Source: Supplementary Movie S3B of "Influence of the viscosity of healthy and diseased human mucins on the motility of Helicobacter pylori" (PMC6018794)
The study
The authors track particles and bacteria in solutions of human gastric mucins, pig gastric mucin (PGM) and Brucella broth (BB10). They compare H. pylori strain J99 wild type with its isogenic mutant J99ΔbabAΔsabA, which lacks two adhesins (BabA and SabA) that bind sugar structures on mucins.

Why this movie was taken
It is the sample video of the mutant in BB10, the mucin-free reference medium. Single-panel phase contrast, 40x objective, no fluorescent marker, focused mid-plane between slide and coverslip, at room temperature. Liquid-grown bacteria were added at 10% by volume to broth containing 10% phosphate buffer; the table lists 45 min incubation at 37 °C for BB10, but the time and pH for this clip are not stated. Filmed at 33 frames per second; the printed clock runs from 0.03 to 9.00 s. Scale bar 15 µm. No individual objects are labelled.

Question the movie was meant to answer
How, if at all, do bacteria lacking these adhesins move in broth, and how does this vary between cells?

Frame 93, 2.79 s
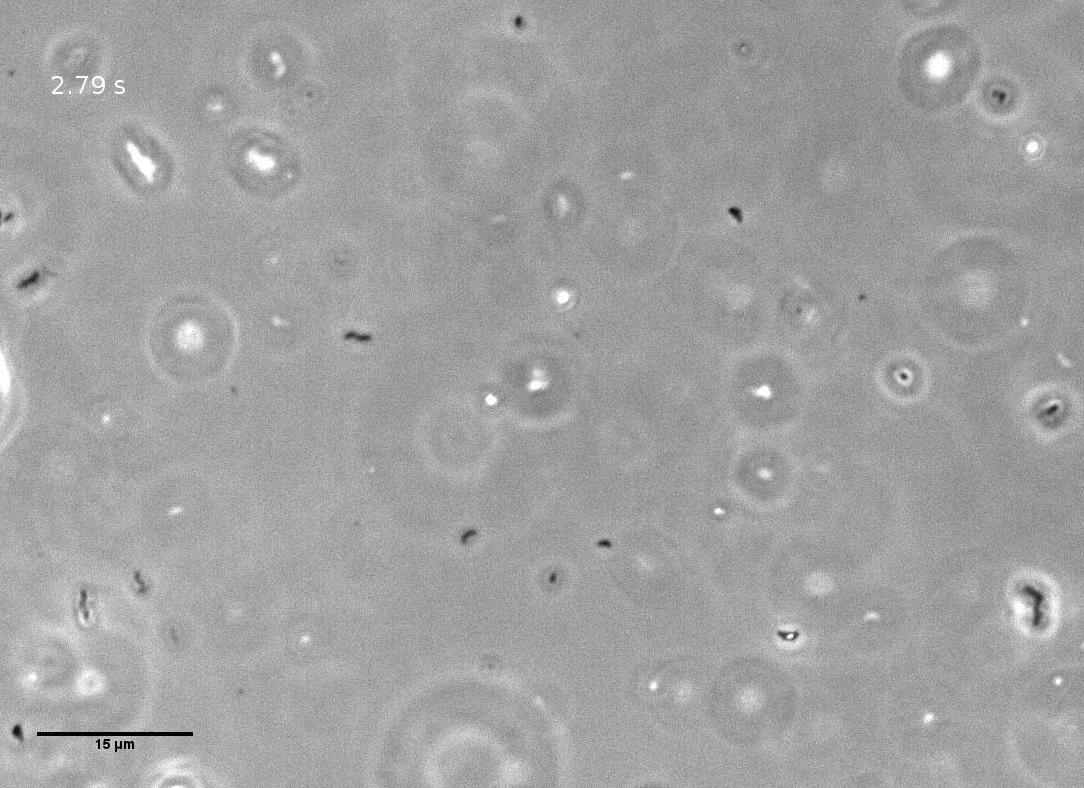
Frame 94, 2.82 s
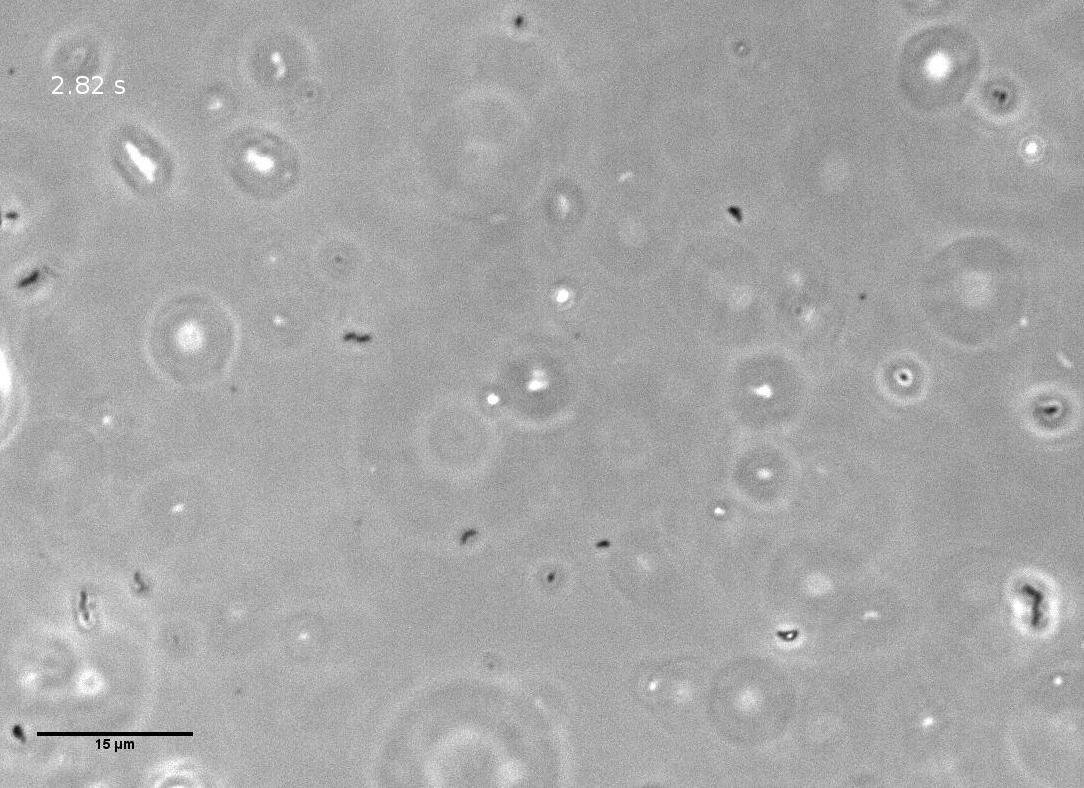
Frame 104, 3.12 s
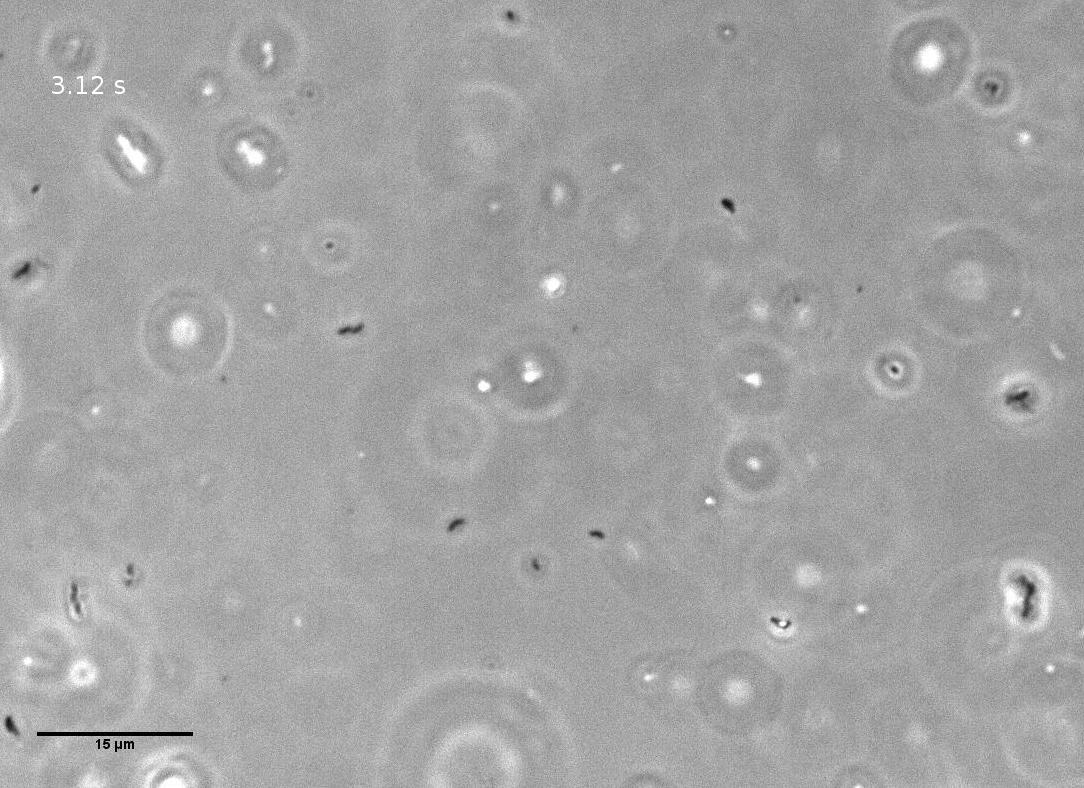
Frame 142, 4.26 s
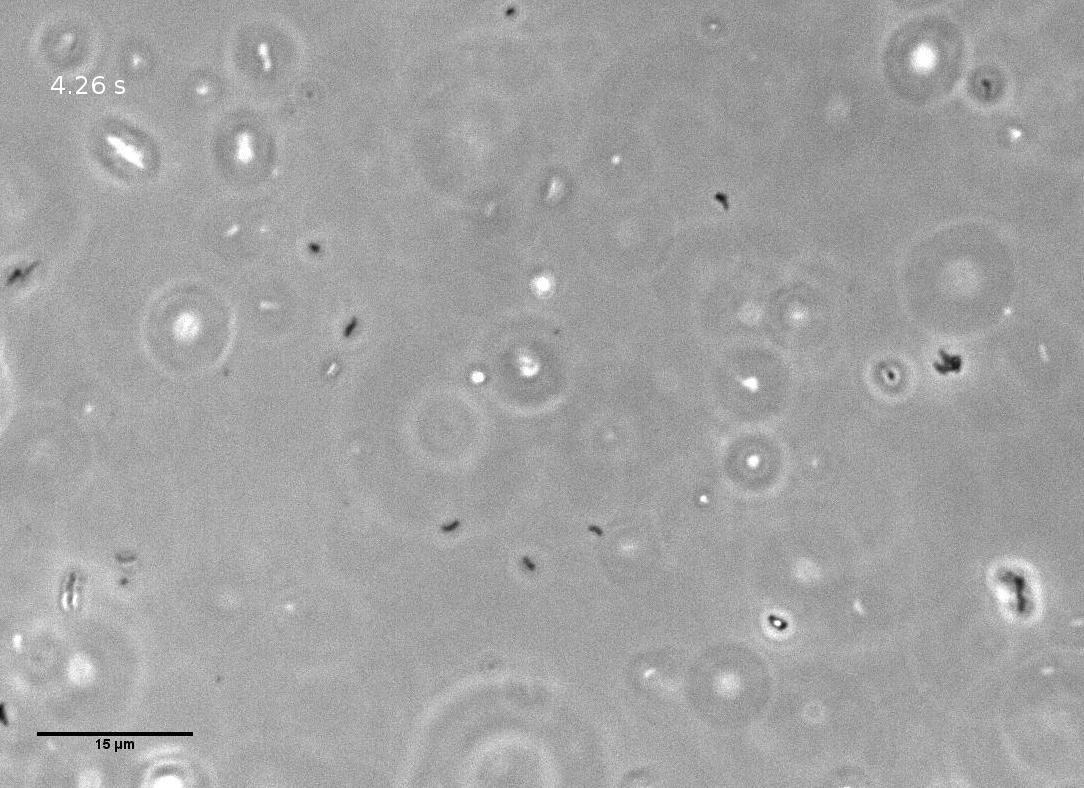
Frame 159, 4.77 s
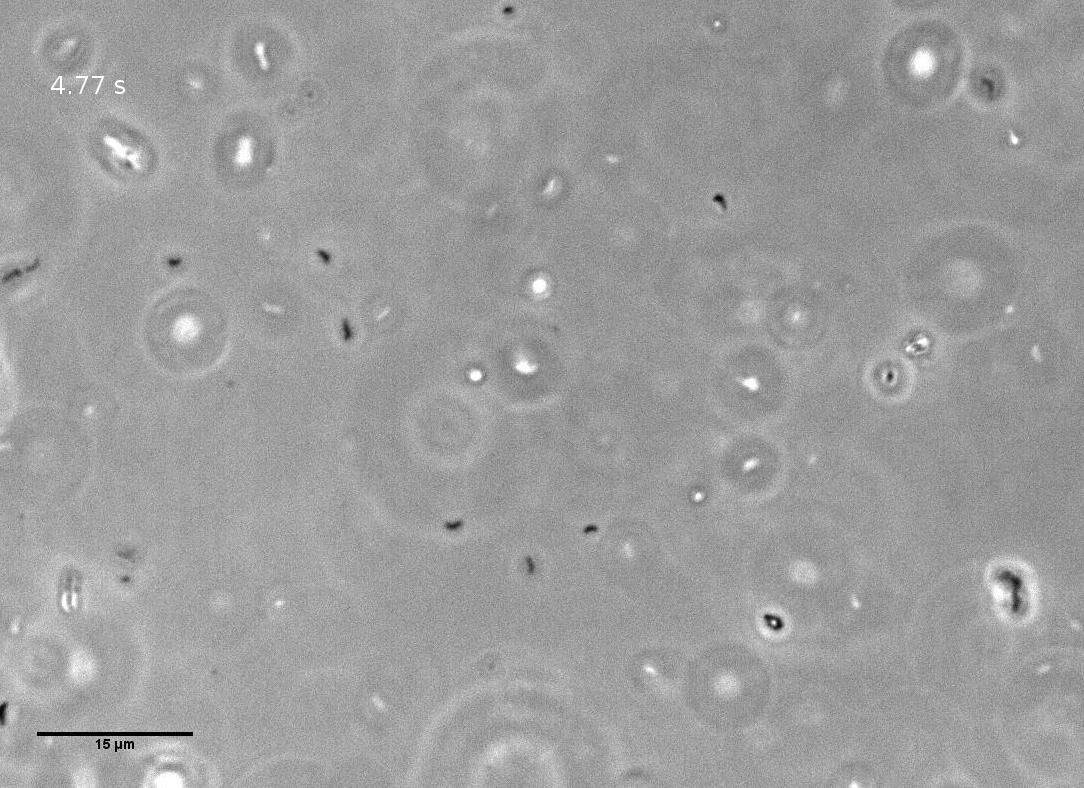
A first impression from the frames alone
A multi-armed body swims almost straight for about 6 s while tumbling and crossing the focal plane. Seen: the body moves about 36 µm at 5-6 µm/s after subtracting drift. Its outline keeps changing (three-pronged, compact, arc, patchy). Its image goes from ringed dark, through sharp near 3.6-4.3 s, to bright with a steadily widening halo, so depth probably changes in one direction and the true speed is higher. Established: a rigid irregular body pushed by off-centre flagella should spin and trace a helix, which keeps its mean course straight. Inference: this may be a cluster or undivided chain whose flagella give one steady net thrust, despite lacking BabA and SabA. The outlines may show spinning about the travel axis rather than random tumbling. A cluster is also larger, so Brownian turning would bend its course less than a single cell's.

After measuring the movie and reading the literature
A small bacterial clump spins as it swims
One several-armed body in a film of stomach bacteria, which seemed to tumble as it swam, is a rigid object turning about three times per second, probably around its direction of travel, while its path stays nearly straight.

What could not be tested comes first: the number of cells, the flagella and the cause of thrust are not visible, and this is one body in one movie.

The motion is real. From frame 77 a several-armed object crosses about 38 um at about 6 um/s after drift is removed, and its path is almost as short as its net displacement. Six of six landmarks moved only 2.7-5.1 um, so flow does not carry it. Its ring shrinks, its contrast flips near frames 147-158, and the ring then widens to 63 px, as one-way travel through focus would give.

It does not tumble. Viewed frame by frame, compact, arc, triangle and hooked outlines return in the same order every 11-12 frames. Similarity peaks at one, two and three periods in frames 87-145 and 159-227, and three of three control objects show no peak. This is a rigid body turning at about 3 Hz for about 11 measured turns, advancing about 2 um per turn. After frame 227 blur removes the signal. The reader's alternative, spinning about the travel axis, is favoured: half-turn images mirror each other across a line within about 10 deg of the course. Yet a full-turn comparison scored nearly as well about a perpendicular line, so that axis is probable rather than shown. Wobble at the spin period lies mostly along the track in focus and across it in one defocused window; a helical path is not proven.

The simplest account is a small H. pylori aggregate, or an undivided or branched body, counter-rotating against its flagella. Rough drag estimates of 0.8-2.7 pN um and 0.14-0.20 pN mean one cell's tuft could suffice. A single malformed cell remains possible, since its longest dimension is within the single-cell range. Size and spin may both straighten the course; one path cannot separate them. The printed scale may understate lengths, which changes speed and load but not rotation rate.

Four of five other movies were scored and none gave a confirmed second case, but some hits were not inspected. One compact wild-type swimmer in broth alternates shape regularly, faster, while travelling straight, so body rotation is probably ordinary here.

The source text, Fig. 4, Fig. 6 and supplement text do not mention it; Fig. S5 was not seen as an image. Clusters without BabA and SabA are no puzzle, since aggregation needs AlpA/AlpB. Caulobacter rosettes that rotate and swim on as little as one motor are the nearest precedent. What remains new is one faster example in H. pylori.

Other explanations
1. Random tumbling or flexing: contradicted in frames 87-145 and 159-227 by peaks at 1, 2 and 3 periods. About 2%; cannot be tested after about 227.
2. Carried or spun by flow: six of 6 landmarks moved only 2.7-5.1 um and the ringed cell it passes shows no periodicity. About 2%.
3. Straightness from size alone: estimated free Brownian turning over 6.4 s is 34-63 deg rms for 1.8-1.2 um radius; segment headings span only 22 deg. Size and spin averaging cannot be separated here; one path cannot test it.
4. One malformed or branched cell: about 20%. Its length fits a single cell; three or more arms and 3.5 um2 area speak against one curved rod.
5. Debris towed by a swimmer: about 5-10%; arms have the contrast and width of cells. Needs labelling.
6. Aliased fast rotation near 30 Hz: <3%; arms change smoothly and it would need about ten times the torque. Exposure time is not stated.
7. Focus or stage movement: unlikely; other clumps keep their appearance, although the nearby ringed cell changes its centre late.

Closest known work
PMC7568532 (opened by passages), nearest: Caulobacter rosettes swim and self-rotate, torque consistent with one flagellar motor. Differs: other species, radius 2-6 um, about 1 rad/s against about 18-19 rad/s here; axis angle varied in bulk and rolling near a surface, here mid-chamber. Left as new: one such case in H. pylori, faster, with the axis probably along travel.
PMC13393416 (opened by passages): H. pylori G27 aggregates in Brucella broth need AlpA/AlpB; babA and sabA mutants behave as wild type; flagella not needed. No passage returned describes aggregates that swim or spin.
PMC10058440 (opened by passages): single Helicobacter cells show body rotation superimposed on linear tracks; not clusters.
PMC7616083 (abstract opening only): choanoflagellate colonies in stochastic helices. PMC5822344 (abstract opening only): E. coli microcolonies circling at an air-liquid interface.

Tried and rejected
First all-movie detector run returned nothing; rewritten. It recovers the body (lag 11, prominence 0.147; after the flip lag 12, 0.064). It is not specific: lag-10 hits near (119,87) are the changing clock, and a uninspected edge object in WT PGM scored higher (0.188, lag 18). A lag-7 moving candidate at the right edge of the main movie was not tested, because my crop failed to follow it (background only). A lag-5 WT broth candidate was not inspected. The WT broth object coming into focus was not tested for spin. The first tracker was pulled toward the ringed cell at about frames 155-165, so correlations there are less reliable. Handedness and 3D speed not attempted: depth sign and scale unknown.

